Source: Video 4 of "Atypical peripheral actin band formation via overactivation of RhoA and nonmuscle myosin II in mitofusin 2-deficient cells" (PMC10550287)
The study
The authors compare wild-type fibroblasts with fibroblasts lacking MFN2, a protein of the outer mitochondrial membrane, and ask what MFN2 does in cell shape, the actin cytoskeleton, calcium handling and migration.

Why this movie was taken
It tests an artificial tether, a GFP protein with endoplasmic reticulum and mitochondrial targeting sequences at opposite ends, which links the two organelles independently of MFN2. Three panels, left to right: wild type (wt); Mfn2-null cells with the control vector (Mfn2-/- vec); Mfn2-null cells with the tether (Mfn2-/- +T). Cells were replated on fibrinogen-coated chamber slides and filmed by phase contrast (20x lens); no fluorescence is shown. Coloured lines are tracks of individual cells, used to measure speed. One image every 10 min; the caption gives 17 h 50 min, the printed clock runs from 00:00 to 18:00 (read as h:min). Scale bar 50 µm.

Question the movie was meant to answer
How do the cells of each line change shape and move after plating, and does the tether make any difference to Mfn2-null cells?

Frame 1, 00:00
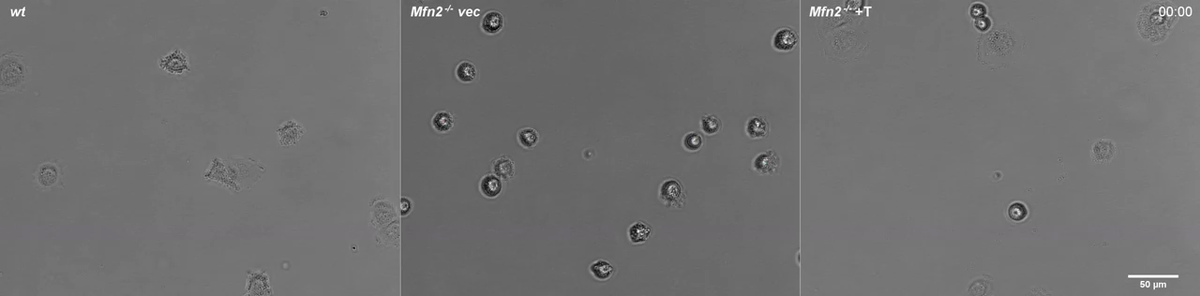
These fibroblasts have just been replated and must rebuild their shape from suspended spheres. Normally, integrins grip the fibrinogen coat and signal through Rac to Arp2/3-driven actin, which pushes out a thin lamella. Focal adhesions then anchor it while Rho and myosin II pull, and an imbalance between front and rear lets the cell polarise and crawl. MFN2 sits on the outer mitochondrial membrane. Some work says it helps hold mitochondria close to the ER, where calcium passes between them, but electron microscopy of Mfn2-null fibroblasts found more contact, not less (PMC3460865), so this role is debated. A change in contact could alter cytosolic calcium, and through it myosin activity and adhesion turnover. The tether is meant to restore only the contact, so it asks whether that alone is enough.

The lines already differ. Wild-type cells have all at least begun to flatten, so they are fairly thin and faint in phase contrast, and one angular cell with irregular protrusions touches a very thin, well-spread neighbour. Nearly all of about 13 Mfn2-null vector cells are still thick, phase-dense spheres, although a few, such as the lowest cell of the close-up group, push out a ruffled or blebbing margin, so attachment and protrusion are not abolished. The tether cells are mixed: several are thin and spread, a few round. This fits delayed spreading that the tether partly relieves, but cell numbers are small and the exact time since plating is not given, so a later start could look the same.

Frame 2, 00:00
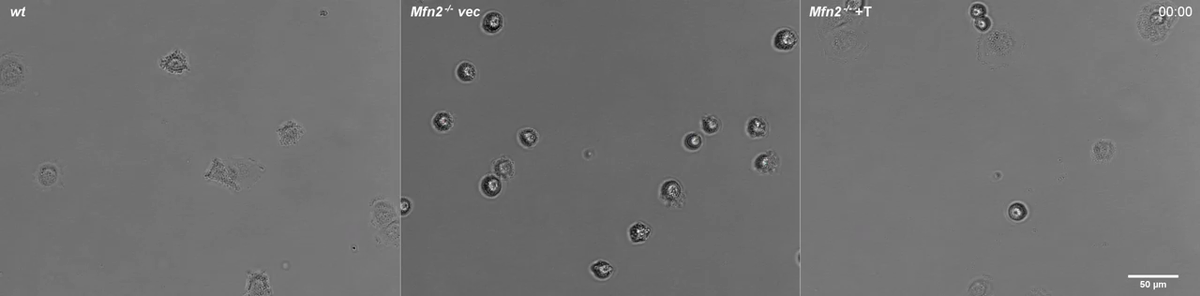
No time has passed on the clock and no cell in any of the three lines has visibly changed shape or position, so this pair says nothing yet about spreading rate or migration.

The wild-type cell seen close up does refine the starting point. Its granular body, with the nucleus and organelles, is still compact and nearly round, and a faint margin with short spikes surrounds it on several sides. This looks like early, unpolarised spreading, in which actin probably pushes the membrane out all around before one side becomes the front. The spikes could be filopodia probing the fibrinogen or retraction fibres left where the edge pulled back, and a still image cannot separate the two. Wild-type spreading is therefore uneven from cell to cell, though even this cell is thinner than the phase-dense Mfn2-null vector cells.

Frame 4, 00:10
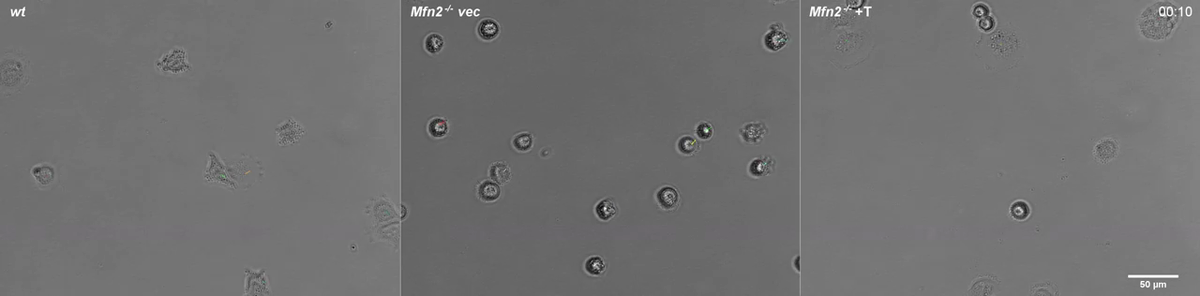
The Mfn2-null vector cells are testing protrusions, and few have yet kept one. Over these ten minutes one cell lost the ragged margin on its lower side and is again a compact sphere with only a narrow rim, while the cell nearest the upper edge of the close-up gained a small lobed fringe. In the same group, one sphere went further and thinned into a flat, ragged patch. Such lobes could be blebs, where myosin-driven cortical pressure lifts membrane off the cortex, or ruffles that fold back because too few adhesions hold them down; earlier work saw extensive ruffling in Mfn2-null fibroblasts that spread but stayed circular (PMC7491649). Blebs usually come and go within a minute or two, so this interval cannot follow one.

Two other spheres shifted by roughly 40 µm without spreading, too fast for fibroblast crawling; they are probably loosely attached and drifting. Most of their neighbours moved together by a few micrometres, which looks like stage shift, so these first short tracks should not be read as migration.

Most wild-type cells stayed thin and in place, including the touching pair formed by the angular cell and its very thin neighbour. One compact wild-type cell drew in its spiky margin and rounded, so retraction is not peculiar to the mutant. The tether line remains mixed, its thin cells still spread and its isolated sphere still round.

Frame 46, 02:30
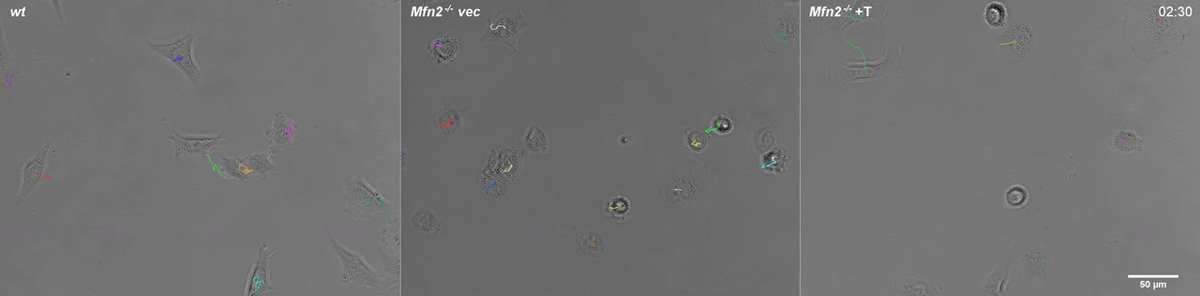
The wild-type cells have broken symmetry: over about two hours most went from ragged, partly spread patches to triangles or spindles with tapered ends and straight or concave sides. Those sides suggest that myosin II is pulling between a few strong adhesions, with a front and rear emerging. One wild-type cell also divides: the very thin cell rounds by 02:00, is two touching lobes at 02:20 and two flat daughters at 02:30, so it gave up its adhesions and rebuilt them within half an hour.

The Mfn2-null vector cells flatten too, and most do so quickly. Of about 13 phase-dense cells at the start, roughly five remain at 00:50 and one to three from 01:20 to 02:30. One of these thinned by 02:00, then was thick and ragged-edged again at 02:30. What they lack is shape change after flattening: most spread cells are round with short tracks, though one gains pointed corners, so actin probably pushes evenly without stable polarity; altered calcium or excess contractility remains a guess.

In the tether line, one cell travelled about 30 µm and now has a broad, concave-sided shape, but another is discoid and the isolated sphere has not spread. Two touching spheres at the upper edge draw together into one rounded mass by 01:20. Rescue is therefore uncertain.

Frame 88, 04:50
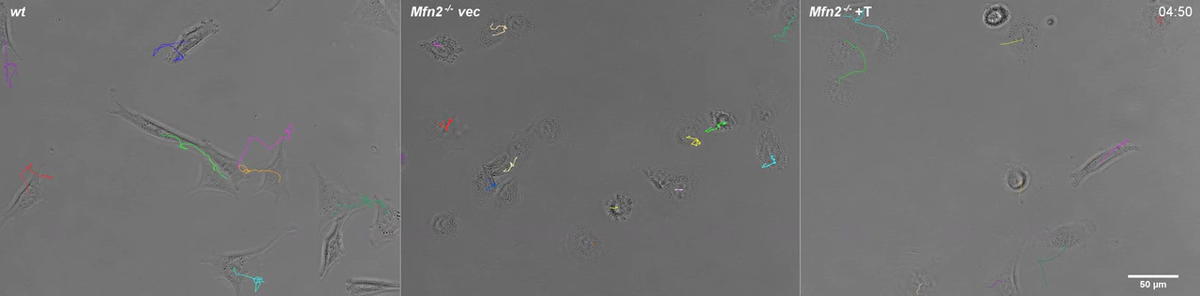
The wild-type cells now migrate by repeatedly re-polarising. The upper cell advanced leftward, gathered into a ragged compact body by 04:00, then drew out a long process on the opposite side and reversed along it by 04:50. Such turns probably need adhesions to release at the old front while Rac-driven actin rebuilds elsewhere. Below, a ragged cell sharpened into a spindle and ended in line with an elongated neighbour, so the very long shape is probably two cells end to end.

Two Mfn2-null vector cells divide. The flat cell near the upper edge pulls in its corners, is a sphere at 03:00, two-lobed at 03:20 and flat again at 03:30; another is a sphere by 03:20, a pair at 03:40 and flat at 03:50. Spread mutant cells can therefore round, cleave and re-adhere within about ten minutes of cleavage. The few cells still thick from plating also thin during this interval, so spreading is not blocked. Some are elongating, but tracks stay short.

With the tether, the earlier disc became a spindle between 02:50 and 03:40 and stayed so. The isolated sphere is not inert: from about 03:40 a granular margin grows on one side while its dense body stays rounded, which looks like slow, one-sided spreading. The mass at the upper edge stays round. This favours partial rescue, though vector cells are elongating too.

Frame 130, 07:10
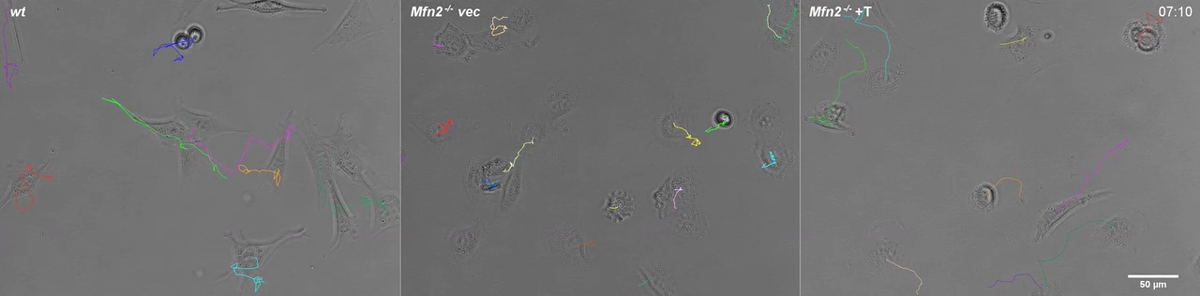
The wild-type cells keep reversing, and one divides. The two end-to-end cells separate by 05:10. One runs tens of micrometres away by 05:30, then nearly stalls while a long process stretches back toward its neighbour. Between 06:40 and 07:10 its body returns along that line, probably as adhesions at the far end release and myosin pulls the body toward the anchored process. The upper spindle rounds by 06:40 and is a touching pair by 07:10, a likely mitosis: adhesions are dismantled and the cortex stiffens before cleavage.

Mfn2-null vector cells remain mostly discs with short, tangled tracks, though one elongates and moves. One flat cell rounds by 06:20, is two-lobed at 06:30 and flat again at 06:40, so it divides. A ragged, half-spread cell instead draws in to a smooth sphere by 07:10 without cleaving, perhaps detaching.

Several tether cells make longer, straighter tracks, and the spindle travels roughly 70 µm, strengthening the case for partial rescue. One travelling cell is a sphere at 06:30, two-lobed at 06:50 and respreading by 07:10, a division. The cell that looked like a persistent sphere crawls: its granular margin leads, its dense body trails, and it follows a smooth arc over about 35 µm, so it is compact but polarised. Only the mass at the upper edge stays round and in place.

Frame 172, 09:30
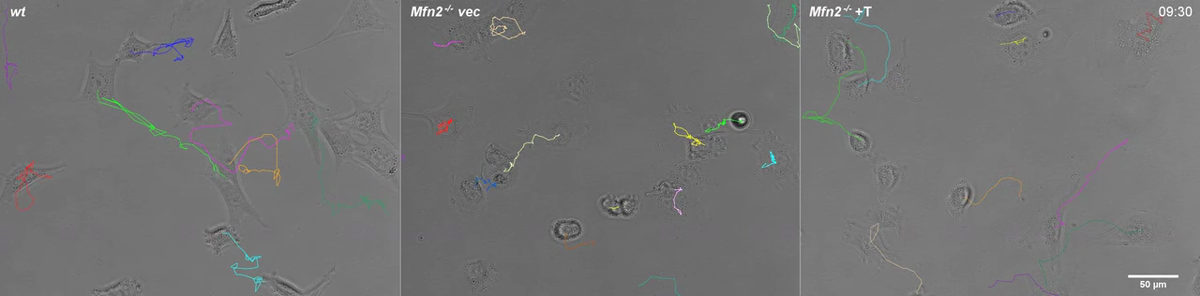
Division now drives most of the shape changes, in all three lines. In the lowest wild-type cell, adhesions are dismantled as the spread polygon becomes a sphere by 07:50; it is two-lobed at 08:10, and by 09:30 its daughters have flattened and parted. The wild-type spindle at the upper edge follows, round at 08:10 and paired at 08:30. Nearby, the reversing cell returns along its old path, probably re-using a persistent axis.

Two Mfn2-null vector discs stay flat until about 08:20 and are spheres by 09:00; one is two-lobed at 09:10, the other by 09:30. Cell-cycle entry and cleavage therefore do not require MFN2, and these spheres are not spreading failures. Other vector cells mostly remain discs with short tracks, and the cell that rounded up by 07:10 stays a sphere without cleaving.

Two tether cells also round and pair (by 08:30 and 09:00), then respread. A daughter of the cell that cleaved at 06:50 crawls roughly 80 µm between 07:20 and 09:00 while its sister stays behind, among the strongest signs yet of tether-line motility. The compact tether cell keeps crawling with its thin margin in front. The tether spindle flattens into a faint, broad cell after 08:20, so its polarity is not stable, and the mass at the upper edge thins into an oval. Partial rescue remains plausible, but mitosis confounds shape here.

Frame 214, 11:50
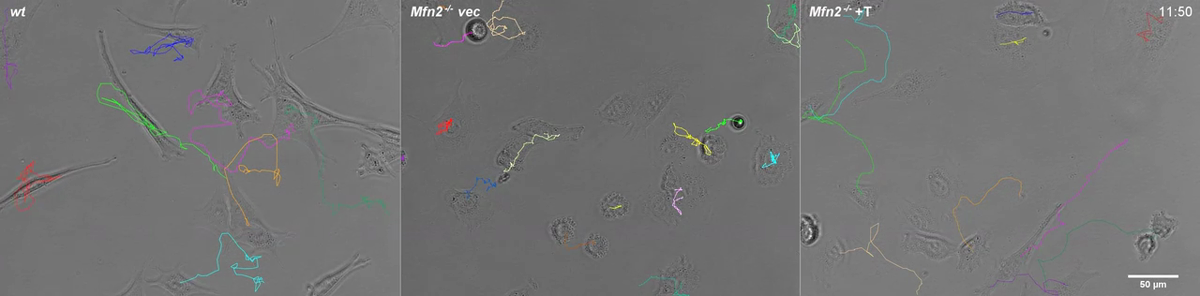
Two neighbouring wild-type cells divide in sequence, showing how quickly this line rebuilds adhesions and polarity. The first rounds by 10:10 and is paired by 10:30; by 11:00 only elongated cells lie there. The second is a sphere at 11:00, paired at 11:20 and flattened with spiky margins by 11:50. Retraction fibres left during rounding may guide such respreading, as in other cultured cells, where daughters re-occupy the mother's footprint (PMC7614879). Elsewhere the reversing cell becomes a very long spindle.

The two Mfn2-null vector cells that cleaved by 09:30 also flatten, but mostly into compact shapes. One pair ends as two discs side by side; the other is drawn out at first, then parts, leaving one small disc that stays in place. Daughters probably re-adhere without establishing a strong axis. One vector cell remains very broad and thin, with pointed corners and a long process, yet barely moves: its poor motility is not simply failed spreading. Another flat cell becomes a sphere by 11:50, perhaps entering mitosis. The sphere that rounded by 07:10 has a second small body beside it at 11:00–11:20, then is smaller and still round at 11:50, so it is probably dying rather than dividing.

Several tether cells continue tens of micrometres, and one is long and tapered, supporting partial rescue. A tracked cell at lower right becomes two phase-dense lobes by 11:40, probably dividing.

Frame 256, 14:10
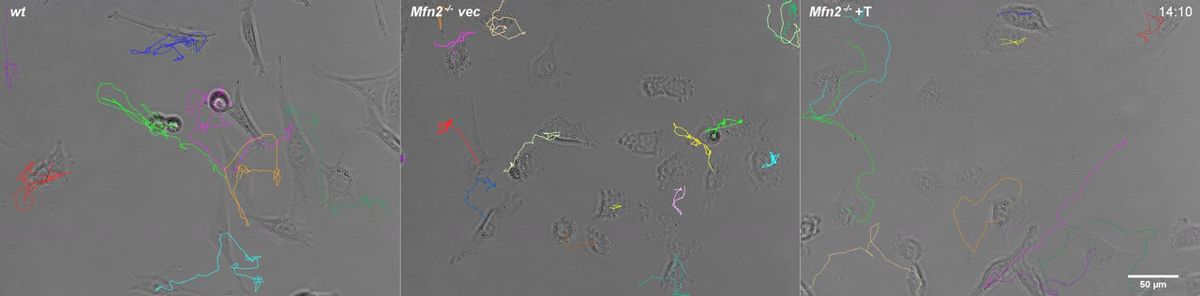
A Mfn2-null vector cell finally turns its asymmetry into movement. The broad cell with the long process stays nearly in place until about 12:30, then its body travels roughly 50 µm away from that process, fastest between 13:10 and 13:20, leaving it stretched behind as a tail. Probably one end became a stable lamella while adhesions under the body released but the rear held on. Its defect looks more like delayed or intermittent polarisation than inability to move. A neighbour also becomes a spindle, and another cell is star-shaped with several long processes at 13:00, though many others remain granular, short-track cells.

Division continues in all lines. A wild-type spindle is a sphere by 12:50, two-lobed at 13:40 and spread by 14:10. At least four vector cells cleave: the 11:50 sphere at 12:00, others at 12:50 and 13:30, and the star-shaped cell, round at 13:30 and two-lobed at 13:50. They spend about 10–30 minutes as spheres, so cleavage is not obviously slower without MFN2. The shrunken vector sphere starts to shift passively and still does not spread.

The tether sphere at the left edge is two-lobed at 12:50 and then flattens slowly; another tether cell divides at 13:20–13:40. The compact crawling tether cell stretches into a short spindle around 12:40. Tether cells still migrate, but the vector cell's run makes rescue harder to judge by eye.

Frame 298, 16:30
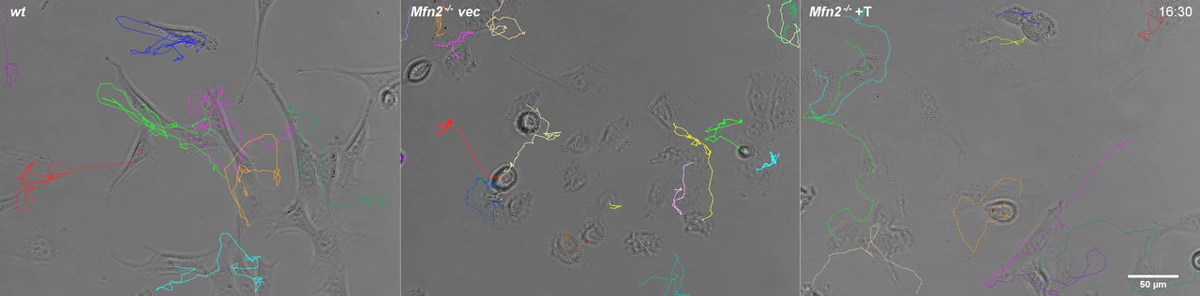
The wild-type cells go from cleavage to crawling within about an hour. The two-lobed cell near the centre has drawn out by 14:30, and by 14:50 its daughters are moving apart, one along the mother's old path, perhaps guided by retraction fibres or residual adhesions. The adjacent sphere is two-lobed by 14:20, leaving fine fibres, and its daughters are spread by 15:20. At the left, the daughters of the cell that cleaved at 13:40 stay joined until 14:30, then contract and part: one heads back along the mother's track, the other runs roughly 80 µm the opposite way, quickly at first, ending with a long tail. By 16:30 several neighbours are long, concave-sided cells under strong traction.

Three Mfn2-null vector cells round by 14:30 and all divide, two-lobed at 14:40, 14:50 and 15:00, and most daughters have respread by 15:20. A daughter of the cell that cleaved at 12:50 moves about 30 µm by 14:50, then slows but covers about 20 µm more, so mutant motility is reduced rather than absent. Three fresh spheres at 16:30, one at the end of the earlier runner's track, may be mitotic or weakly attached; none has cleaved yet.

In the tether line, one cell of the group at the upper edge is two-lobed at 16:00, so that once-rounded mass holds several cells and can divide. The once-compact travelling cell stays put and thickens into a teardrop. Partial rescue gains no new support here.

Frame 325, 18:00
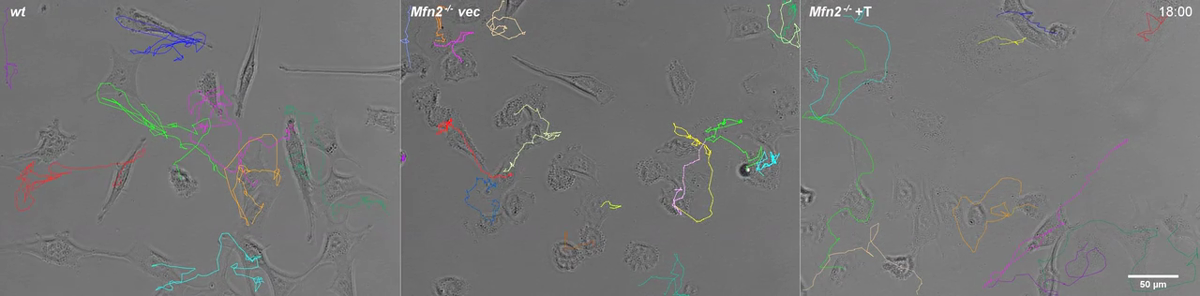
Mitosis again sets cell shape, and some Mfn2-null daughters polarise at once. All three vector spheres were dividing: the central one and the one at the end of the earlier runner's track are two-lobed by 16:40, the upper-left one by 16:50. The central and upper-left daughters flatten within tens of minutes into compact discs. The runner's apparent daughters differ: flat by 16:50, they are elongated by 17:20, and one creeps back along the runner's old path while the other stretches the opposite way. Another vector cell draws out into a long spindle. Polarity without MFN2 is therefore weak or infrequent, not abolished.

In the close-up, a thin disc pulls in from 17:00, is a sphere at 17:10–17:20, has a two-lobed outline at 17:30 and is flat by 17:40. That time course fits mitosis, but a small sphere stuck to it hides any furrow. The small sphere is the cell that rounded by 07:10 and shrank, probably dead, so its track is not crawling.

The tether teardrop was entering mitosis: it is a sphere at 16:40, cleaves by 17:00 and is flat by 17:10, when a cell of the group at the upper edge is also two-lobed.

Wild-type cells end mostly as tapered spindles, though a few are compact and ragged. Weak elongation and short tracks without MFN2 are well supported; tracks in the tether line reach about as far as wild-type ones, while its cell shapes stay varied.

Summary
Fibroblasts replated on fibrinogen spread by integrin adhesion and actin-driven protrusion, then polarise as myosin traction and adhesion release become uneven. Wild-type cells were already partly spread at 00:00 and were mostly triangles or spindles by 02:30. They then crawled by repeated re-polarisation, often reversing along an earlier path (04:50–09:30).

Nearly all Mfn2-null vector cells began as thick spheres. Most flattened within the first hour (about 13 phase-dense cells at 00:00, five at 00:50) and the last by about 04:00, largely into discs with short tracks. Some polarised later; one ran roughly 50 µm between 12:30 and 14:10. The tether line began mixed. Several cells made long tracks by 07:10, and even a compact cell that looked like an unspread sphere was crawling with a thin margin in front.

Mitosis repeatedly reset shape, from 02:00 in wild type, 03:00 in vector and 06:30 in tether cells: cells rounded, cleaved and respread in all three lines. At 18:00 wild-type cells are mostly tapered and vector cells mostly compact discs with a few elongated cells, while tether cells remain varied. MFN2's role in ER–mitochondria contact is debated (PMC3460865), and phase contrast shows neither contact nor calcium. Earlier work found round, ruffling Mfn2-null fibroblasts, and in MFN2-depleted neutrophil-like cells a tether lowered calcium and restored chemotaxis, with overactive Rac as the proposed cause (PMC7491649).

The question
The movie answers this largely for movement and only partly for shape. Without MFN2, elongation is weaker and tracks are shorter, although late runs (14:10) and spindles (18:00) show that polarity and motility are not abolished. The greatest span of a track, measured at the end, is typically about 110 µm in wild type (8 tracks), about 50 µm in vector cells (12 tracks, including the shrunken sphere that was moved passively) and about 115 µm with the tether (10 tracks, two of them faint and estimated by eye). The tether thus appears to bring range of movement to roughly the wild-type level in this field, while a few tether cells hardly move and many stay broad or compact. Delayed spreading is less certain: in another recording from the study, untreated-control wild-type and Mfn2-null cells both start as spheres and both have mostly flattened within an hour, so the difference at 00:00 may partly reflect time since plating. This is one field per line, span is not speed, and mitosis confounds shape. Replicate speed and shape measurements are needed, and calcium and organelle contact are not tested here.

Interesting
First, Mfn2-null cells re-adhere quickly after cleavage: several pairs were flat within 10–20 minutes (03:20–03:30, 03:40–03:50, 06:30–06:40), although some replated cells took hours. Retraction fibres or residual adhesions, which guide respreading in other cells (PMC7614879), may bypass a defect in starting adhesion from suspension. I am fairly sure of the timing and unsure of the cause. Comparing respreading after mitosis and after replating, with labelled paxillin and integrin, would test it.

Second, cells retrace their paths: wild-type cells by reversing (07:10) and as daughters (14:50), and a probable daughter of the vector runner moving back along its track (17:20–18:00). This suggests a persistent axis, deposited matrix or residual adhesions, and that such cues do not require MFN2. The pattern is clear in a few cells, but crowding could contribute. Imaging centrosome and microtubules, labelling deposited fibronectin, or plating on micropatterned lines would separate these.

Third, one broad Mfn2-null cell with a long process barely moved for hours, then travelled, leaving a tail (12:30–14:10). Polarity may depend on crossing a contractility, Rac or calcium threshold, rather than on spreading alone. This is one cell, so confidence is low. Simultaneous calcium and myosin imaging, with graded ROCK, myosin light chain kinase or Rac inhibition, would test it.

